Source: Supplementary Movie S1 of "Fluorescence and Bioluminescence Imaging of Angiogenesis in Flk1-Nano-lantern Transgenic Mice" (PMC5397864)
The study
The authors made a transgenic mouse in which a BAC carrying Flk1 regulatory sequence drives Nano-lantern, a fusion of the fluorescent protein Venus and an enhanced Renilla luciferase, and tested it as a reporter for imaging endothelial cells in embryos, cultured aortic rings and tumours.

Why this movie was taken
It tests long-term imaging by bioluminescence, which needs no excitation light. Rings about 1 mm long, cut from the thoracic aorta of Flk1-Nano-lantern mice, were embedded in type I collagen gel and cultured with VEGF-A. Single greyscale panel: white is light emitted by Nano-lantern-expressing (Flk1 reporter) cells after adding the substrate coelenterazine-h (5 µM; half the medium replaced every 6 h). 20x objective, EMCCD camera, no emission filter. One image every 30 min over about 18 h; 38 frames, no printed clock. No scale is given for the movie, and which transgenic line (#2 or #23) is shown is not stated.

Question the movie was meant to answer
Can endothelial cells of an aortic ring be followed over many hours by luminescence alone, and what do they do over that time?

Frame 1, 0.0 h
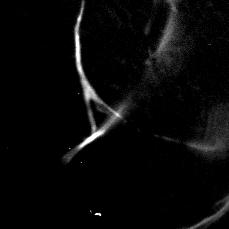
An aortic ring in collagen is a cut vessel that rebuilds capillary-like sprouts. In this assay generally, injury and VEGF-A activate endothelial cells lining the aorta; VEGF-A binds Flk1 (VEGFR2), leading tip cells invade the collagen, and stalk cells follow, divide and form tubes, often with unlabelled fibroblasts and mural cells alongside. Here, cells with active Flk1 regulatory sequence make Nano-lantern, whose luciferase oxidises coelenterazine-h and passes much of the energy to Venus. Light therefore reports reporter protein, substrate and oxygen together, not VEGF signalling directly. The experiment asks whether this glow can sustain 18 h of tracking, and whether the sprouts extend, branch, join or regress.

Sprouting is already well under way: endothelial cells form long, continuous cords in the gel. One cord forks into two thin branches that reach a second, thicker cord, enclosing a small triangle of collagen. This looks like a network loop, though in one projected view the branches could be crossing at different depths rather than fused. The second cord continues past the loop to a blunt, dimmer end, probably its growing front. Its opposite part fades into blurred light, probably because it leaves the focal plane toward the ring or deeper sprouts. Lumens cannot be judged, and movement is not yet testable.

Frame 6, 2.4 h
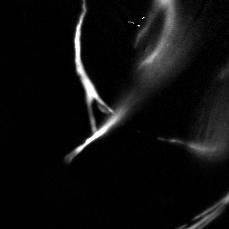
The endothelial network is remodelling locally rather than advancing everywhere. Near the ring, two neighbouring sprouts push their tapered ends further into the collagen, toward the loop, probably by protrusion at the tip and pulling on the matrix while cells behind follow. Meanwhile, one branch of the loop withdraws: its thin end first projected across the thick cord and now stops at the cord's near edge. That free end suggests a probing process that overshot and retracted, so this corner was probably not a sealed junction at the start; whether it is attached now remains unclear. The other branch holds its position.

The blunt end of the thick cord has not advanced, which weakens my earlier reading of it as a growing front; it may be paused. The cord's bright stretch now reaches further toward the ring, perhaps as cells shift along it or into focus. Light also rises and dips across the whole culture, pointing to substrate supply or display scaling rather than Flk1 induction.

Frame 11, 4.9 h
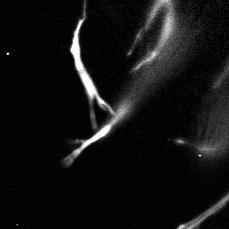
The network is now extending, branching and regressing at once, so neighbouring endothelial cells are behaving differently in the same VEGF-A. The thick cord puts out a new side process just behind its blunt end: a stub by 2.9 h, it lengthens to a thin filament by 4.9 h, probably a new tip cell probing the collagen. The blunt end broadens and creeps forward at most, while both sprouts near the ring keep advancing.

The isolated sprout on the other side of the cord instead withdraws toward its base, its light gathering into a small bead, as if the leading process lost adhesion and contracted. Along the forked cord, cell material shifts toward the fork, leaving a thin thread behind; collective migration or contraction could both do this. One loop branch now stops just short of the thick cord, favouring a touching or overlapping corner over a stable junction. In the other branch, a narrow slit closes into a thicker strand.

The image grows grainier, probably from falling substrate, so brightness is a poor guide to Flk1 activity.

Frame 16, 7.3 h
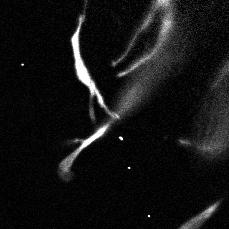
The endothelial network is now advancing at three tips while its loop comes undone. The thick cord's blunt end, earlier paused, resumes growth: it swells, pushes on and bends into a rounded, dimmer bulb, probably leaving the focal plane. Its side filament gains no length, so that probe has stalled. Both sprouts near the ring extend steadily, their tips small, thin and probably led by migrating cells.

One loop branch retracts, opening a clear gap from the thick cord. The other lengthens onto the cord and ends in a frayed tip, which looks more like a probing front crossing or crawling over it than a sealed junction. The cord dims beside this contact, through thinning or defocus.

In the forked cord, the thick cell mass moves back from the fork, so the earlier shift toward it was not sustained one-way migration; cells probably shuffle both ways. A separate distant cord now tapers at its ring-side end, suggesting cells moving outward or a thinned, perhaps broken, link.

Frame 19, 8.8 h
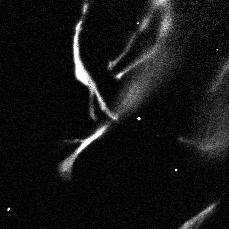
The endothelial network slows and mostly probes and redistributes cells. Of the two sprouts near the ring, one creeps forward and its pointed tip broadens into a small foot with short prongs. That is probably a tip cell spreading protrusions to sample the collagen. The other barely advances as its tip gathers into a compact, brighter bead, through cell bunching or a shift in focus.

The thick cord's bulb makes no progress, but its side filament grows longer and thinner, so the stall I described was a pause.

In the forked cord, cell material keeps spreading away from the fork: the old shoulder smooths out, and a new swelling appears on the thin thread upstream. This supports cells moving along the cord, though contraction could also redistribute them. Downstream, the branch touching the thick cord dims, and its frayed tip draws together and pulls back slightly, consistent with an unsealed contact. The shorter branch neither retracts further nor closes its gap.

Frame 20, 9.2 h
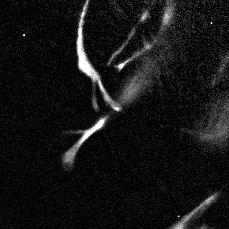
The whole culture moves together between these frames, so most of the displacement is a shift of gel or stage, perhaps from handling or a medium change, and not cell migration. Measured against the thick cord, its bulb, the loop gap and both loop branches barely move.

The real activity is at the two ring-side sprouts, whose tips exchange behaviour. The sprout that had a broad foot draws it into a thin point and pushes clearly further into the collagen. Its neighbour barely advances, but its compact bead opens into a flared tip with short prongs. This suits tip cells alternating between spreading to sample the matrix and extending one dominant protrusion, so that bead was probably not a stalled end. Short spurs also appear further back on this neighbour, either new side protrusions or structures brought into focus.

The narrow neck upstream in the forked cord fills in, consistent with cells still spreading along it.

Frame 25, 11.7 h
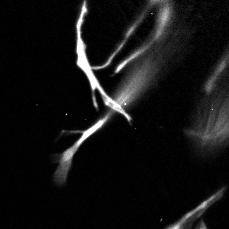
The network switches from probing to fast outgrowth, and one ring-side sprout reaches the forked cord. Its tip cell turns sharply from 10.2 h, sends a thin process across the gap and meets the cord's side by 11.7 h. Such a directed turn suggests guidance by the cord or by strained collagen, and could begin anastomosis; fusion, or mere overlap in depth, is unresolved. The neighbouring sprout's flared tip narrows and edges forward.

The long loop branch now extends well past the thick cord, supporting crossing over a sealed junction. It also widens around a dark slit, either parallel strands or an early lumen. The fork moves down toward the short branch's nearly stationary tip, probably as cells fill the crotch.

The thick cord's bulb advances again and adds a side lobe, while its filament bends at the tip.

Light rises and noise falls abruptly by 9.7 h, before most of this growth, fitting fresh substrate rather than Flk1 induction; a medium change may also have stimulated growth.

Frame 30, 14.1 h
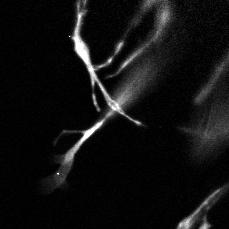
Cells redistribute along the network while several tips keep advancing. The sprout that reached the forked cord keeps its contact, and its cell material gathers toward the cord into a bright, beaded segment. Behind it, the link to its parent sprout thins and dims, as if the tip cell's body were following its process, though defocus could add to the fading. The lasting contact favours adhesion but doesn't prove fusion. The neighbouring sprout now extends a thin process toward the same cord, so both may be following a shared cue.

The forked cord's thick mass moves upstream again, and the crotch reopens, so the earlier filling was temporary. The long branch keeps extending as it thins. Its slit shortens into a small ring at the crossing, which weakens the early-lumen reading; parallel processes or a cell body with a dark nucleus or vacuole are possible.

The isolated sprout that withdrew early now puts a faint process back out along its old line, toward the long branch, so that withdrawal was not permanent regression. A separate sprout beyond it also advances steadily. At the distant cord on the opposite side, a new process rises and reaches the cord's flank by about 12.6 h, another apparent contact. The thick cord's bulb spreads into a broad, dim foot, and its filament lengthens past the bend.

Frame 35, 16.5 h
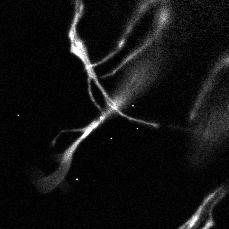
The network is now making connections: the short loop branch bends its tip toward the thick cord, reaches it by about 15.1 h and stays in contact, closing the loop again. The contact persists but nothing here shows that the two cords have fused.

The long branch keeps growing, then turns after 15.6 h toward a faint thread. That thread is the isolated sprout's own re-extending process, lying along the line from which it withdrew in the first hours. By 16.5 h only a very dim stretch separates the two tips. Mutual guidance through filopodia, strained collagen or local signals could steer them; material left behind by the earlier withdrawal is another possible track, though matrix is not imaged. The slit at the long branch's crossing closes, further weakening the lumen reading.

The ring-side sprout keeps its contact, but its link to its parent brightens again, so the earlier fading was not lasting detachment. Its neighbour creeps closer to the forked cord without clearly touching. The separate sprout beyond the isolated one keeps advancing, its tip now close above the thread. Grain increases again, consistent with substrate running down.

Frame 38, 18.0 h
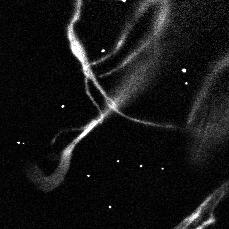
The endothelial network closes in on another connection while the short branch keeps its own. The long branch grows at a steady pace until about 17.5 h, then slows, following the isolated sprout's faint process. From 17.0 h a dim but unbroken thread joins the two, so the sprouts probably meet through fine filopodia, though one projected view leaves fusion unproven. The separate advancing sprout brings its tapered tip almost to the same place, so more than two sprouts may be converging there. The short branch stays attached: its lower part straightens, and by 17.0 h the thick cord's bright stretch tapers into the contact, as expected if cells adhere and pull there.

The forked cord's angular mass smooths into a spindle as cells spread along it. The first ring-side sprout holds its contact, and its neighbour still stops short. The thick cord's foot loses its small side lobe and resolves into a hook, suggesting one front has prevailed.

Luminescence alone has thus tracked extension, retraction and contact for 18 h, despite renewed grain probably caused by falling substrate. It cannot show lumens or perfusion here.

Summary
The cultured aorta regrows capillary-like sprouts. In aortic rings generally, injury and VEGF-A activate endothelial cells, tip cells invade the collagen and followers build the cord. Here Nano-lantern light marks cells with Flk1 reporter activity, but also depends on substrate, oxygen and focus.

Cords already existed at 0 h. Early on, neighbouring structures behaved differently: by 4.9 h two ring-side sprouts had advanced and the thick cord had put out a side filament, while an isolated sprout withdrew. By 7.3 h the short loop branch had retracted, opening the loop. From 7.3 to 8.8 h outgrowth slowed and tips mostly probed, alternating broad and pointed forms. It then resumed: one ring-side sprout moved on by 9.2 h, turned at 10.2 h and met the forked cord by 11.7 h, keeping contact to the end. The short branch regained contact by about 15.1 h. The long branch crossed the thick cord while the isolated sprout re-extended along its old line; a dim, unbroken thread joined the two from 17.0 h. The network was therefore built by repeated extension, withdrawal and contact.

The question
Partly, and clearly for the tracking itself. Luminescence alone followed the same labelled cords and tips for 18 h. The 4.9, 9.2, 14.1 and 18.0 h frames show sprouts extending, branches retracting, a loop opening and closing, and a sprout contacting the forked cord. Continued growth to the last frame shows that the culture stayed active, although without a control the movie cannot show that imaging was harmless.

Individual cells are not resolved within cords, so division, cell exchange and tip-cell identity remain inferred. Contacts may be fusion or overlap in depth. Lumens and perfusion are untested, endothelial identity rests on the reporter, and brightness cannot be read as Flk1 activity.

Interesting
1. Tips seem to steer toward other vessels: one turned into the forked cord (10.2–11.7 h), and the long branch turned along the isolated sprout's process (15.6–18.0 h), which lies where that sprout had withdrawn. Strained collagen, local signals or material left by the withdrawal could guide them. Moderate confidence in the turning, low in the cause. Test with 3D imaging of collagen fibres and basement membrane, laser cutting of the matrix between tips, and VE-cadherin staining of contacts.

2. The forked cord's thick mass moved toward the fork (4.9 h), then away (7.3–8.8 h), and changed position again later. Cells may migrate both ways within a cord, or the cord may contract. In other aortic explants, tracked endothelial nuclei often move forward and then turn back toward the base (PMC6594931). Confident in the redistribution, unsure of the mechanism. Test with mosaic nuclear labels and myosin inhibition.

3. Outgrowth resumed around an abrupt recovery of light by 9.7 h, when signal relative to noise rose about fivefold. Medium renewal might have helped, but one tip had already moved on at 9.2 h, before the recovery, and sprouts had grown about as fast at 4.9–7.3 h. This is the only clear recovery in 18 h, although medium was reportedly renewed every 6 h. Low confidence. Test with logged exchanges, with and without VEGF-A or substrate, against continuous perfusion, measuring tip speed in replicate rings.

